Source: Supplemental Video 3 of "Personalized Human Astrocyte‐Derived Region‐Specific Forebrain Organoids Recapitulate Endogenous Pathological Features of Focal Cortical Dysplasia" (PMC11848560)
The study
The authors reprogrammed astrocytes from surgically removed brain tissue of patients with focal cortical dysplasia type II, an epilepsy-causing cortical malformation, into induced pluripotent stem cells. From these they grew dorsal (DFO) and ventral (VFO) forebrain organoids and compared their structure, gene expression and activity with controls.

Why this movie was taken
It is part of the functional examination of living organoids from two patients, P2 and P5. Four panels in a 2 x 2 layout, labelled with organoid type, patient and day of culture: top left DFO-P2 Day 94, top right DFO-P5 Day 60, bottom left VFO-P2 Day 42, bottom right VFO-P5 Day 51. There is no control panel. The images look like transmitted light without a fluorescent marker; the imaging mode is not stated for this movie. No clock or scale bar is visible in the frames supplied, and the frame interval is not given. Many frames in the file are repeats.

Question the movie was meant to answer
Does any part of these living organoids move by itself, and if so where, with what timing, and does it differ between panels?

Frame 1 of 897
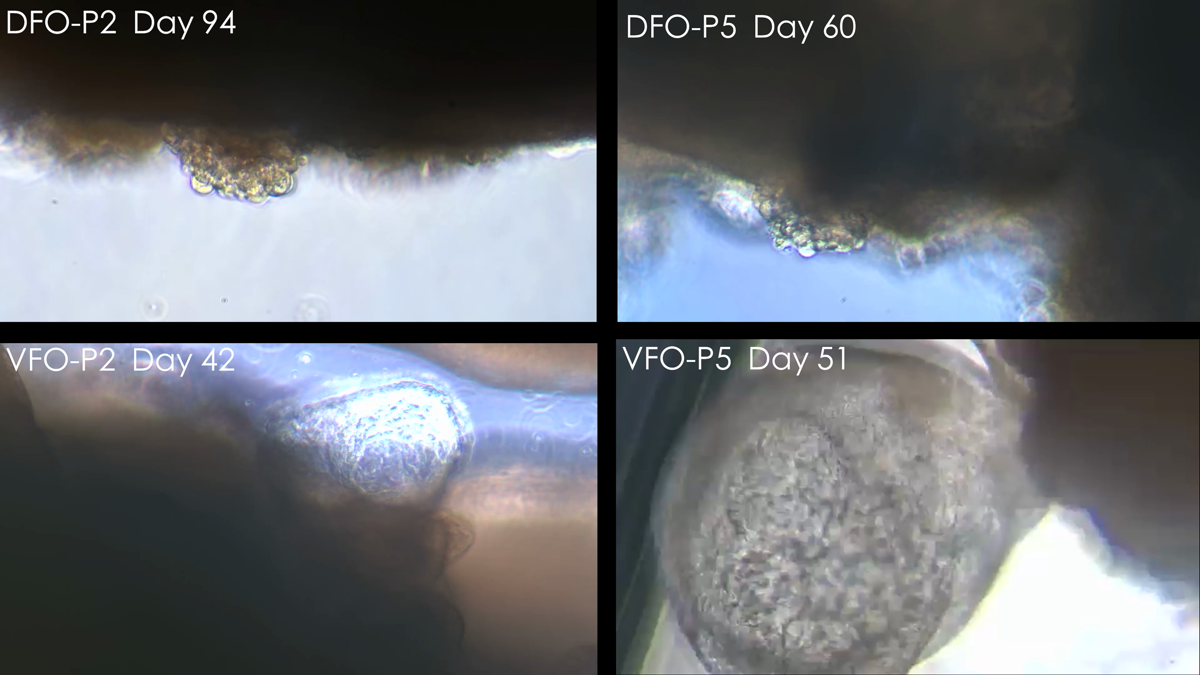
Each organoid is a ball of human neural tissue grown from a patient's reprogrammed astrocytes. Progenitors normally line internal, ventricle-like cavities and shed neurons outward, with dorsal organoids biased toward excitatory cortical lineages and ventral ones toward interneuron lineages. In all four, the tissue is too thick to pass much light, so the core is dark and only the margin and thin-walled outgrowths can be read.

The dorsal organoids from both patients carry a small cluster of rounded, refractile cells bulging from an otherwise ragged edge. The ventral organoids instead bear translucent, rounded outgrowths: a compact, textured one in P2, and in P5 a large one with a smooth, pale rim around a mottled, probably cellular interior, beside opaque tissue. These may be fluid-filled epithelial cysts, but without markers their identity is a guess.

The movie asks whether any of this tissue moves by itself. Neuronal firing alone does not visibly displace tissue. In rodent brain, motile ependymal cilia beat tens of times a second (PMC5651853) and stir the fluid, whereas contractile muscle-like cells shorten rhythmically, around once a second or slower, and tug their neighbours. One frame shows structure only, so it cannot say whether any of these tissues is at rest or caught mid-contraction. With ages differing and no control, panel differences cannot be assigned to disease.

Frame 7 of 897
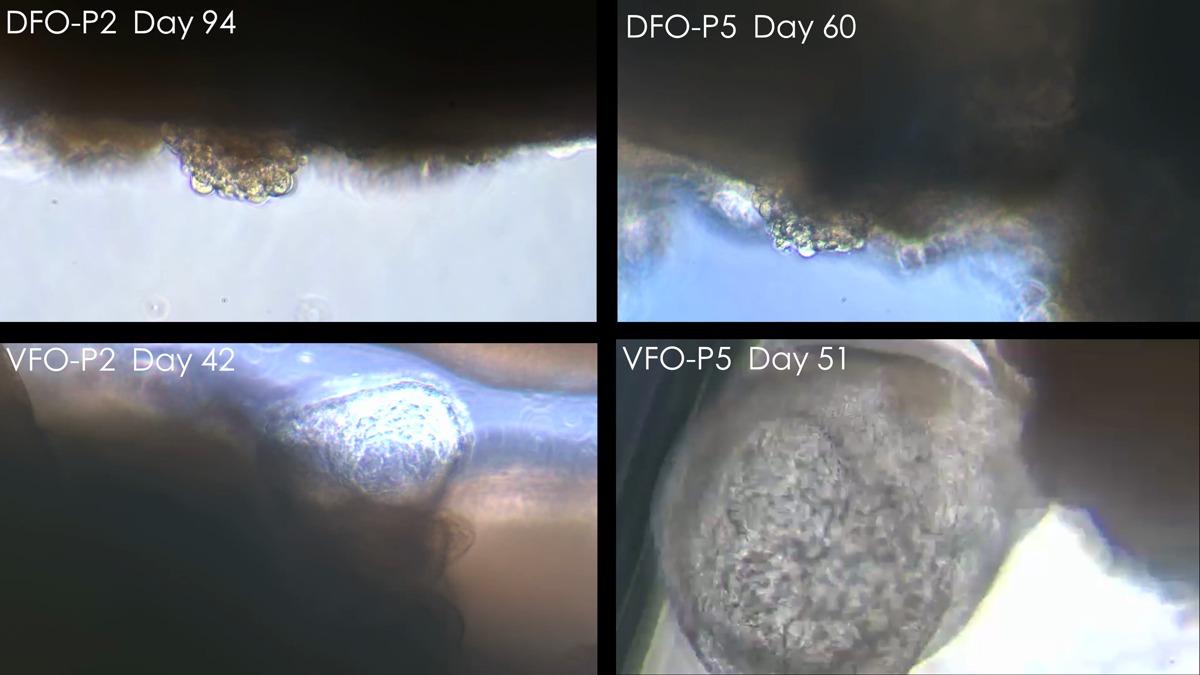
The P5 ventral outgrowth is already moving. Cells of its interior next to the lower flank shift slightly deeper into the outgrowth, by well under one percent of its width, while the flank holds its position. A shift confined to this side of the outgrowth, with the opaque organoid beside it still, fits a local pull inside the wall more than movement of the dish. The opening frames are coarsely compressed, so the change in grain is a poor guide and the displacement has to carry the reading.

The refractile cell clusters on both dorsal margins keep their outlines and their attachment to the opaque tissue, and show no clear beat. The P2 ventral outgrowth keeps its contour; any smaller pulse there would be hard to separate from the compression.

Several cells moving together point to a contractile patch or to fluid pressing on the wall. Cilia are too fine to resolve here and should show as shimmer or drifting fluid. A few frames cannot show whether the tissue returns, so rhythm is still open.

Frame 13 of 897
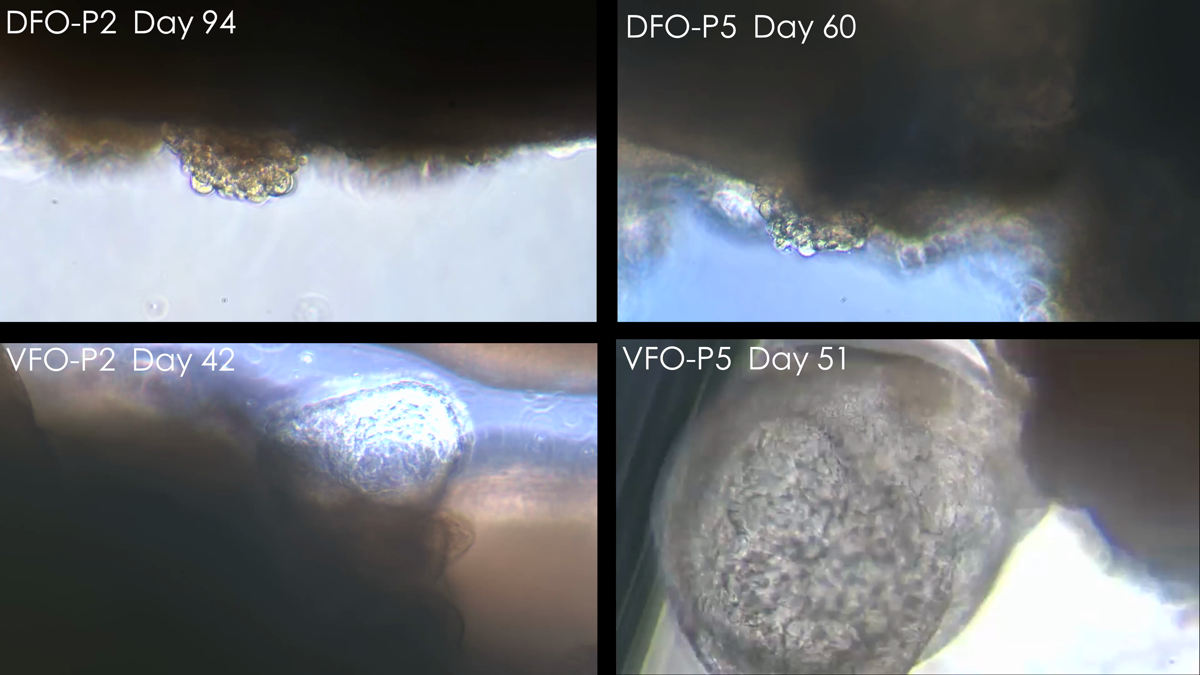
The P5 ventral outgrowth relaxes. Its lower flank, beside the opaque organoid, springs outward by roughly half a percent of the outgrowth's width, nearly all within four frames, and the neighbouring interior cells slide back with it. The flank had therefore been held in by a pull in the earlier frames. The opaque organoid at the junction stays where it was, which argues that the outgrowth moved by itself and the dish did not.

A fast return with no change in the outgrowth's overall form is what a stretched, elastic wall does when contractile cells let go. Fluid leaving a cyst could also slacken the wall, but would probably act more slowly. The interior also looks crisper, though much of that comes from image compression clearing after the start, so I give weight only to the displacement of the flank.

The two dorsal organoids stay at rest, with their refractile cells in the same order and equally attached, and the P2 ventral outgrowth keeps its contour. One relaxation does not yet make a rhythm.

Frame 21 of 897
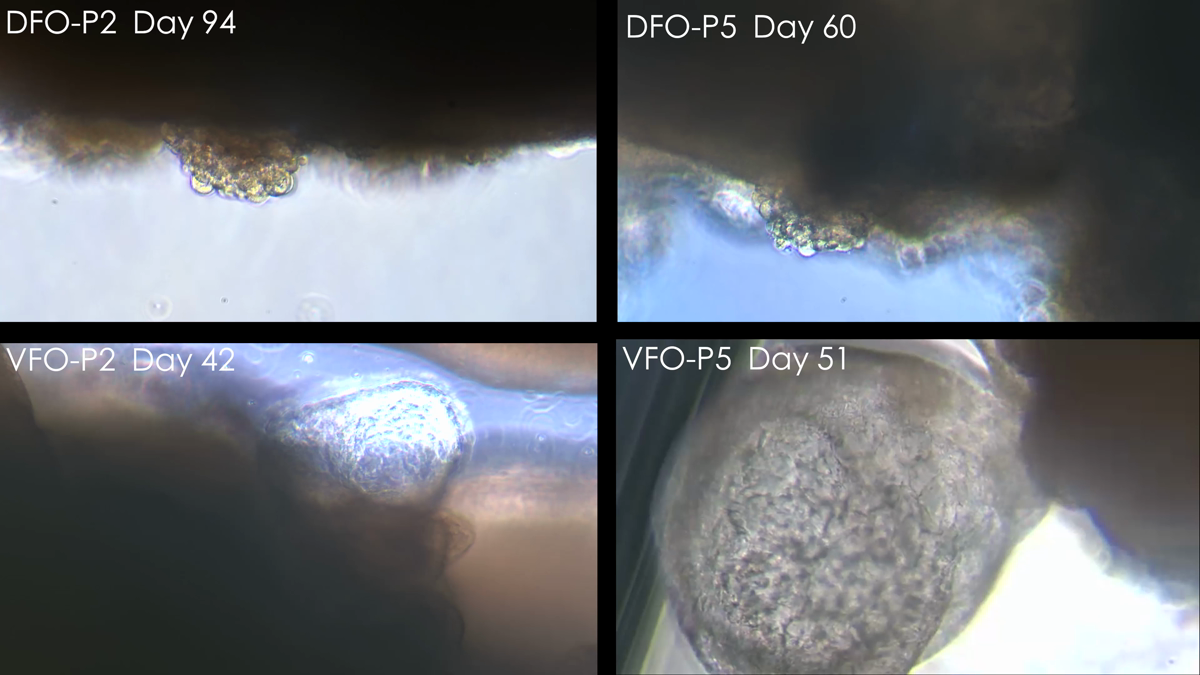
All four organoids are quiet over this interval. The P5 ventral outgrowth finishes settling in its first frames and then stays relaxed: the lower flank holds one position, and the cleft along the upper edge of the dense region and the fine crevices toward the organoid side keep their places. The pull that ended earlier leaves no residual movement, so the wall recovers fully and then waits.

The persistence of these landmarks suggests that the mottling is mostly anchored cells, since loose material would be carried along by a strong internal current. A pause after a brief contraction is what a contractile patch would show between beats; continuously beating cilia would not be expected to stop and start in this way. Slow flow, and cilia too fine to see, remain possible.

The compact P2 ventral outgrowth keeps its outline, and both dorsal cell clusters stay attached to their margins without a beat. No rhythm or difference between panels can be claimed yet.

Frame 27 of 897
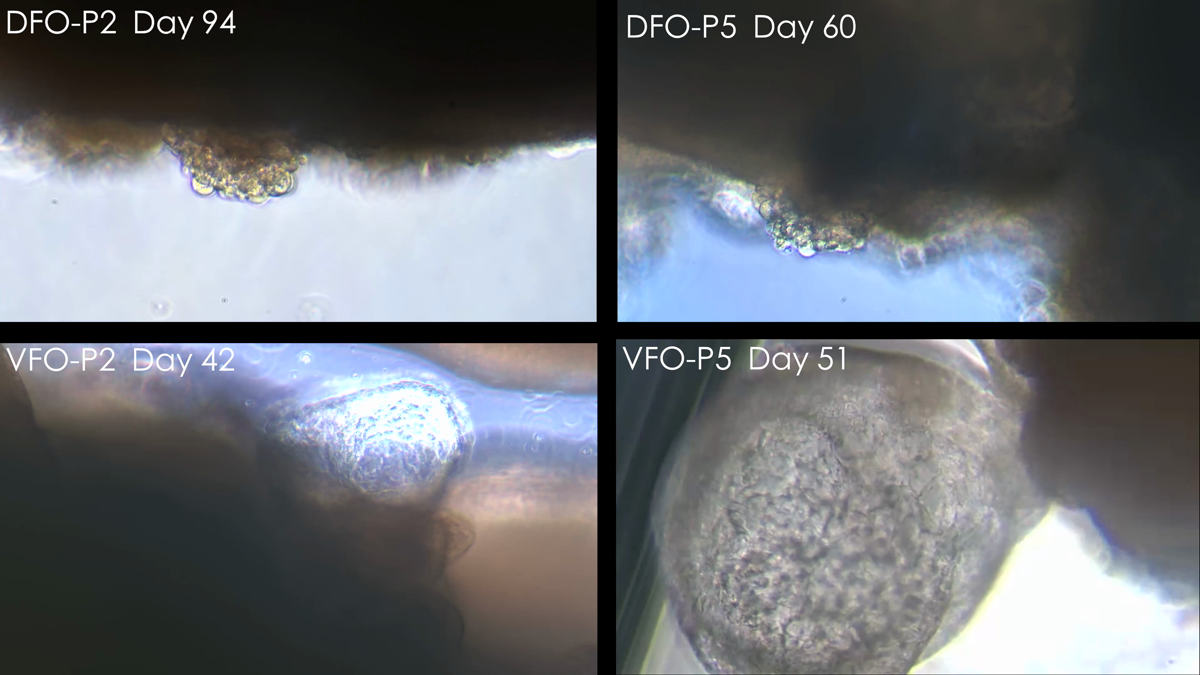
Three of the four organoids now move within a few frames of one another. The refractile cells on the P2 dorsal margin jump together: one end of the cluster swings outward, by about one percent of the cluster's width, while the opposite end swings back toward the organoid, so the cluster rocks on its attachment. The ragged margin beside it hardly moves, so the force arises in or just beneath the cluster.

The P2 ventral outgrowth gives a much smaller pulse, with its rim shifting by a fraction of a percent of its width just before the dorsal cluster moves. The P5 ventral flank begins to draw inward again after its pause, roughly 25 frames after its earlier contraction. A second pull at the same site makes a repeating contraction likely, though two are too few to give a rate. These three dishes are separate, so their near coincidence is probably chance.

The P5 dorsal cluster stays at rest. Small particles beside the P2 dorsal cluster do not jump with it, so the tissue, not the field, is moving, and muscle-like cells explain this better than cilia.

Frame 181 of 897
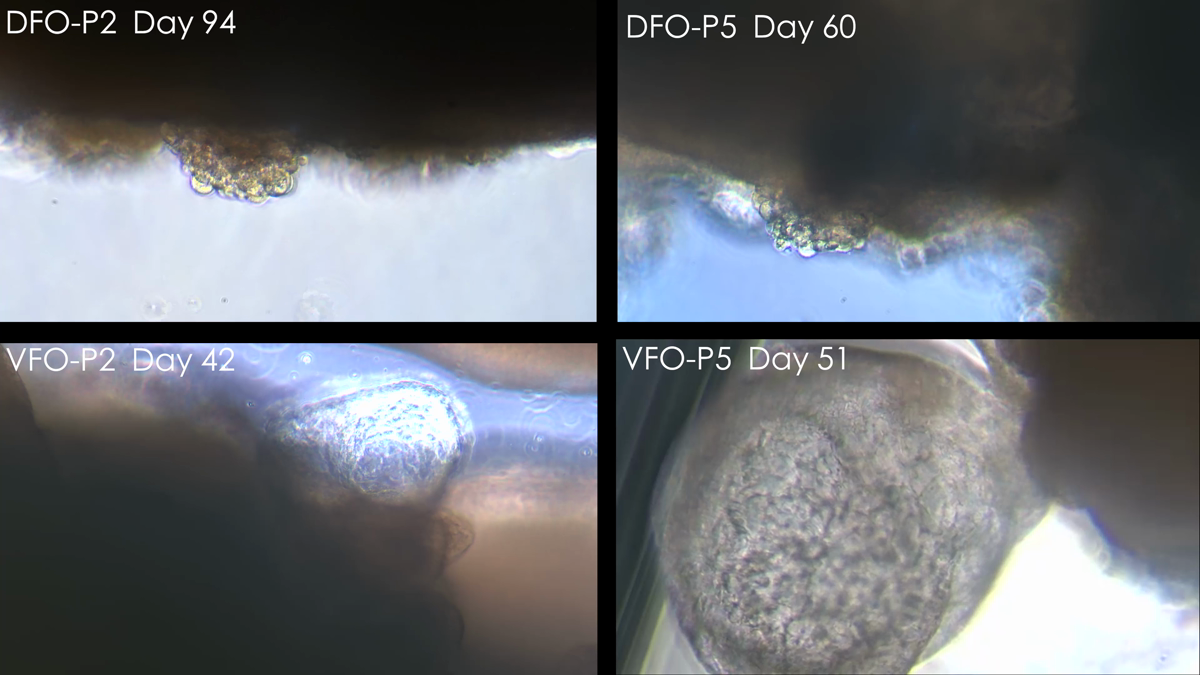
All four organoids beat in this interval, each at its own pace. The refractile cells on the P2 dorsal margin rock every 32 to 36 frames. Those on the P5 dorsal margin jerk for the first time at frame 39 and then about every 39 frames; the cluster shifts along the margin while the neighbouring lobe is drawn toward it, so tissue on both sides converges as it would around a contracting patch. The P2 ventral outgrowth pulses about every 22 frames, and the P5 ventral outgrowth about every 25, its lower flank pulling in and its inner cells converging on the region behind it.

Each contraction lasts only a few frames and the tissue returns to nearly the same place, so outlines and attachments look unchanged between beats. Frame 181 catches both ventral outgrowths contracted and both dorsal clusters relaxed. Four unrelated rhythms rule out one shared shake or playback fault, and suggest that each patch carries its own pacemaker. The cells are probably muscle-like; nothing here identifies them.

A small particle near the P2 dorsal cluster drifts slowly past it without jumping at each beat, which fits convection better than a ciliary current.

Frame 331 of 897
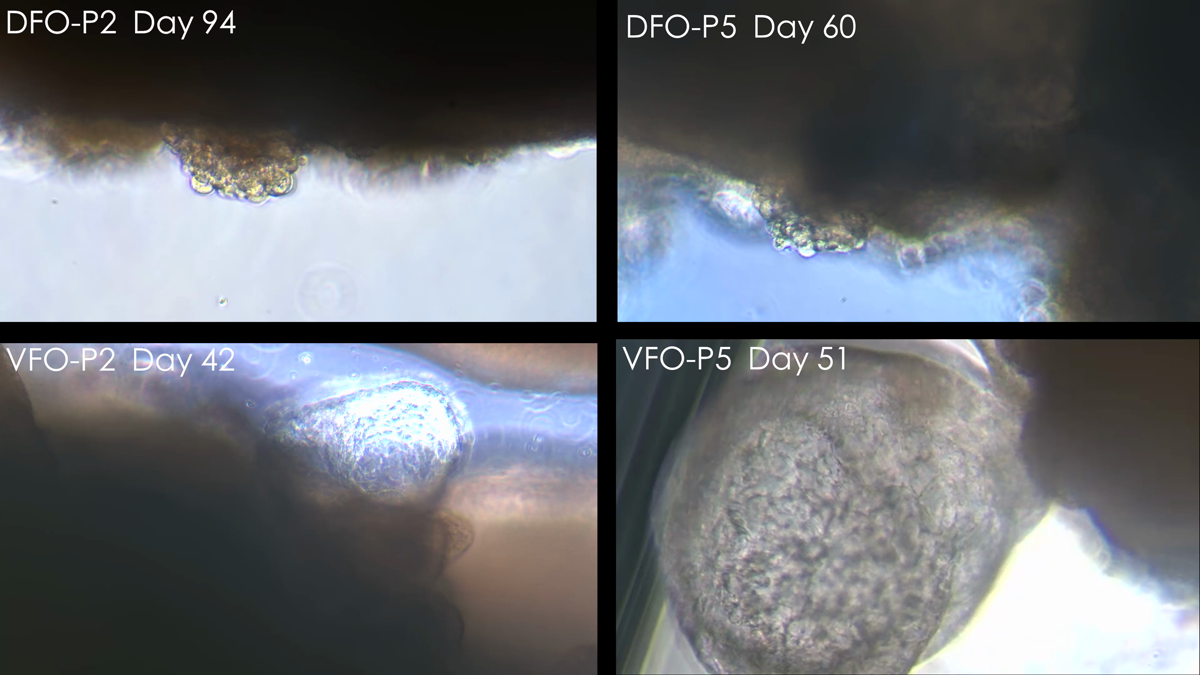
The four organoids keep beating at four separate rates. The P2 dorsal cluster rocks every 32 to 36 frames, and the P5 dorsal cluster every 40 to 46, a little slower than its first beats. The P2 ventral outgrowth pulses every 20 to 26 frames, and the P5 ventral outgrowth every 22 to 28. Frame 331 falls as the P5 dorsal cluster recovers from its beat at frame 327, with the P5 ventral interior still displaced and the P2 dorsal cluster about to move again.

On the P5 dorsal margin the beat has a sharp onset and a slower return: the refractile cells reach their furthest point within about two frames and take several more to settle. Fast shortening followed by slower recoil fits excitable, muscle-like cells working against elastic tissue, and does not fit cilia. No cumulative shortening, swelling or detachment follows.

The particle in the medium by the P2 dorsal cluster has drifted further in the same direction. A speck below the P5 dorsal cluster stays perfectly fixed even when the tissue beside it moves, so it is probably on the optics and says nothing about flow. A loose particle has also come into view near the P5 dorsal margin.

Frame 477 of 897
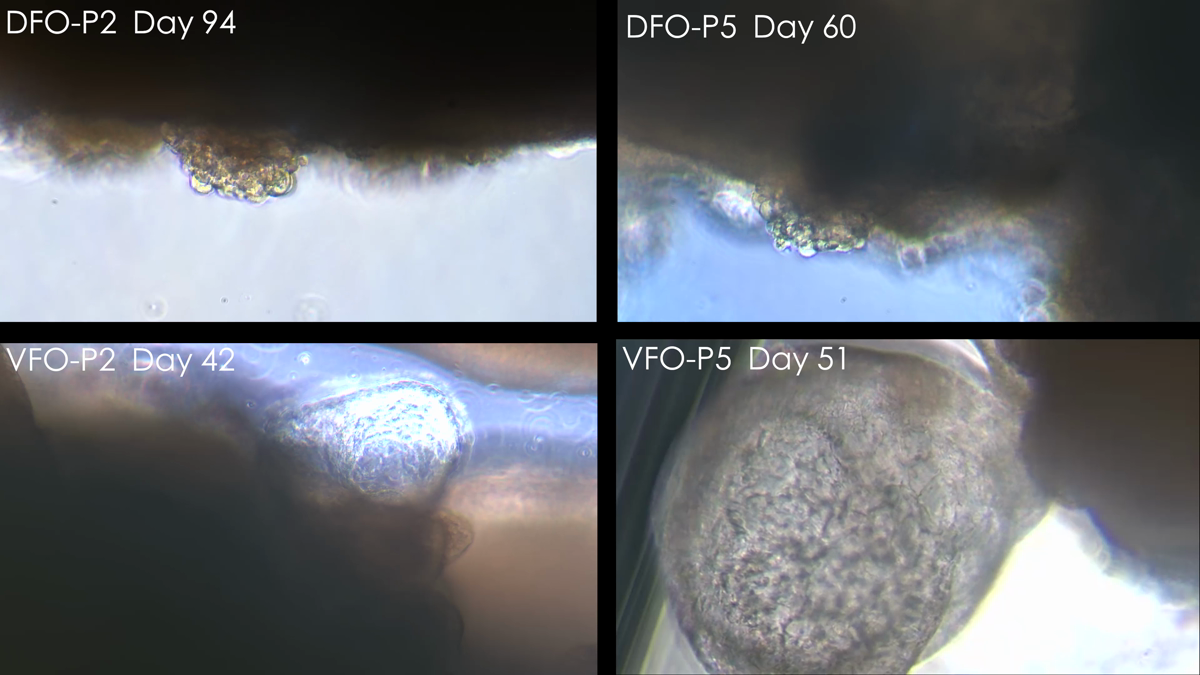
All four organoids continue their rhythmic contractions. The P5 dorsal cluster beats at frames 369, 411 and 453, the P2 dorsal cluster about every 34 frames, and the ventral outgrowths about every 24 frames in P2 and 25 in P5. In the P5 dorsal organoid the refractile cells move along the margin and the neighbouring lobe is pulled toward them, then everything recoils to its earlier place.

A different event follows between frames 467 and 475. The P5 dorsal cells smear perpendicular to the organoid edge, but the whole visible margin blurs in that direction, including tissue far from the cluster. It also falls between beats and has no directed pull. This is therefore probably a jolt of the dish or a damaged stretch of video, and not a contraction. The speck that stays sharp is no evidence against a jolt, since it appears fixed to the optics.

Over the same frames the particles around P2's dorsal organoid switch abruptly to an older arrangement while its cluster keeps beating. Fluid cannot do that in one step, so that rearrangement is a video artefact. Neither event changes the biological picture of four independent contractile patches, whose cells remain unidentified.

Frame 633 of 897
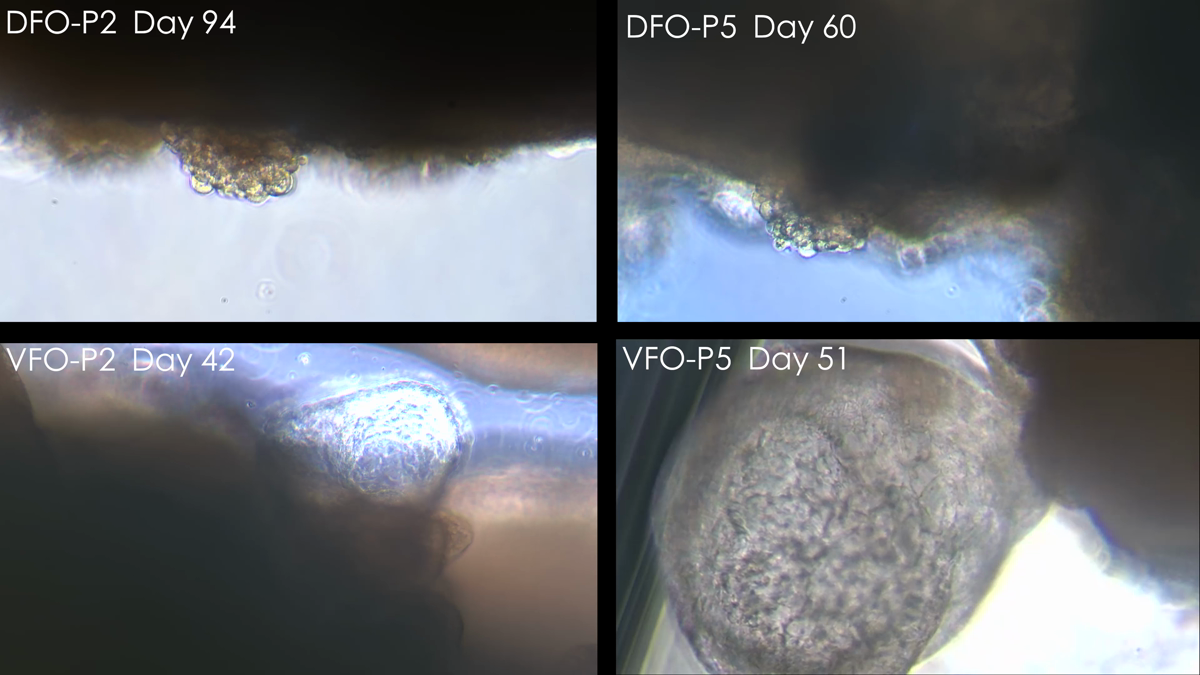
The four contractile patches keep working, and their rates now separate further. The P5 dorsal cluster beats at frames 495, 541, 585 and 627, so its intervals have lengthened to about 44 frames from about 39 at the start. The P2 dorsal cluster holds near 34 frames. The P2 ventral outgrowth pulses about every 24 frames and the P5 ventral outgrowth about every 26. Frame 633 catches the P5 ventral flank drawn in at a contraction, with both dorsal clusters near rest.

Slowing in one cluster while the other stays steady suggests that each patch sets its own pace; temperature, light or time out of the incubator could all slow a pacemaker, and the movie reports none of them. Each contraction still relaxes fully, and the cells keep their order and attachment, so the beating is not tearing the tissue.

The rounded particle in the medium below the P5 dorsal tissue creeps slowly toward the cluster, without jerking at each beat. The particle beside P2's dorsal organoid also drifts on steadily. Slow convection explains both more simply than a ciliary current.

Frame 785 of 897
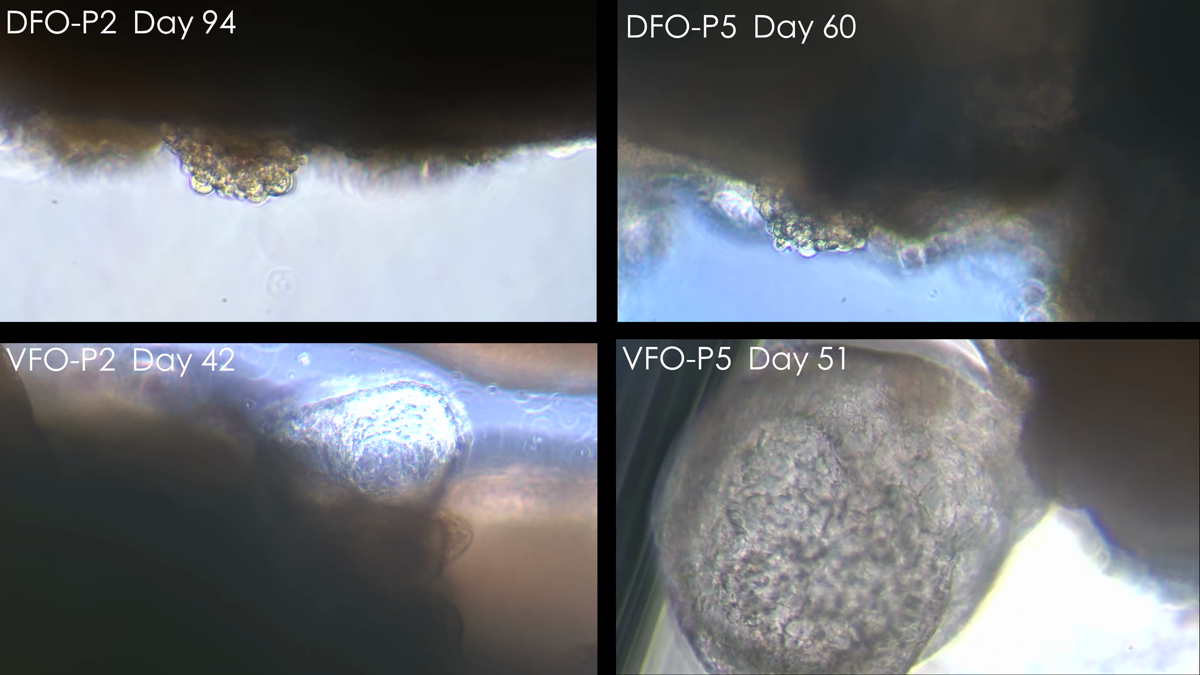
The beating goes on in all four organoids, with the P5 dorsal cluster slowing further. Its refractile cells move at frames 677, 725 and 771, intervals of 46 to 50 frames against about 39 near the start, yet each excursion is as large as before. The pacing has weakened, then, while the force and the elastic return have not. The P2 dorsal cluster keeps its interval of 30 to 36 frames.

The P2 ventral outgrowth pulses every 26 frames, slower than its earlier 22, with its last pulse in this interval at frame 777. The P5 ventral outgrowth holds at about 26 frames; frame 785 falls as its flank begins to draw in again. Each patch still relaxes to its earlier place without shortening, swelling or cell loss.

The particle below the P5 dorsal tissue drifts slowly along the margin toward the refractile cells, while the fixed speck is probably on the optics. The drift does not follow the beat, which suggests convection more than ciliary flow, though weak flow cannot be excluded. The ventral pair beats faster than the dorsal pair, but with one organoid each and different ages this cannot be assigned to organoid type.

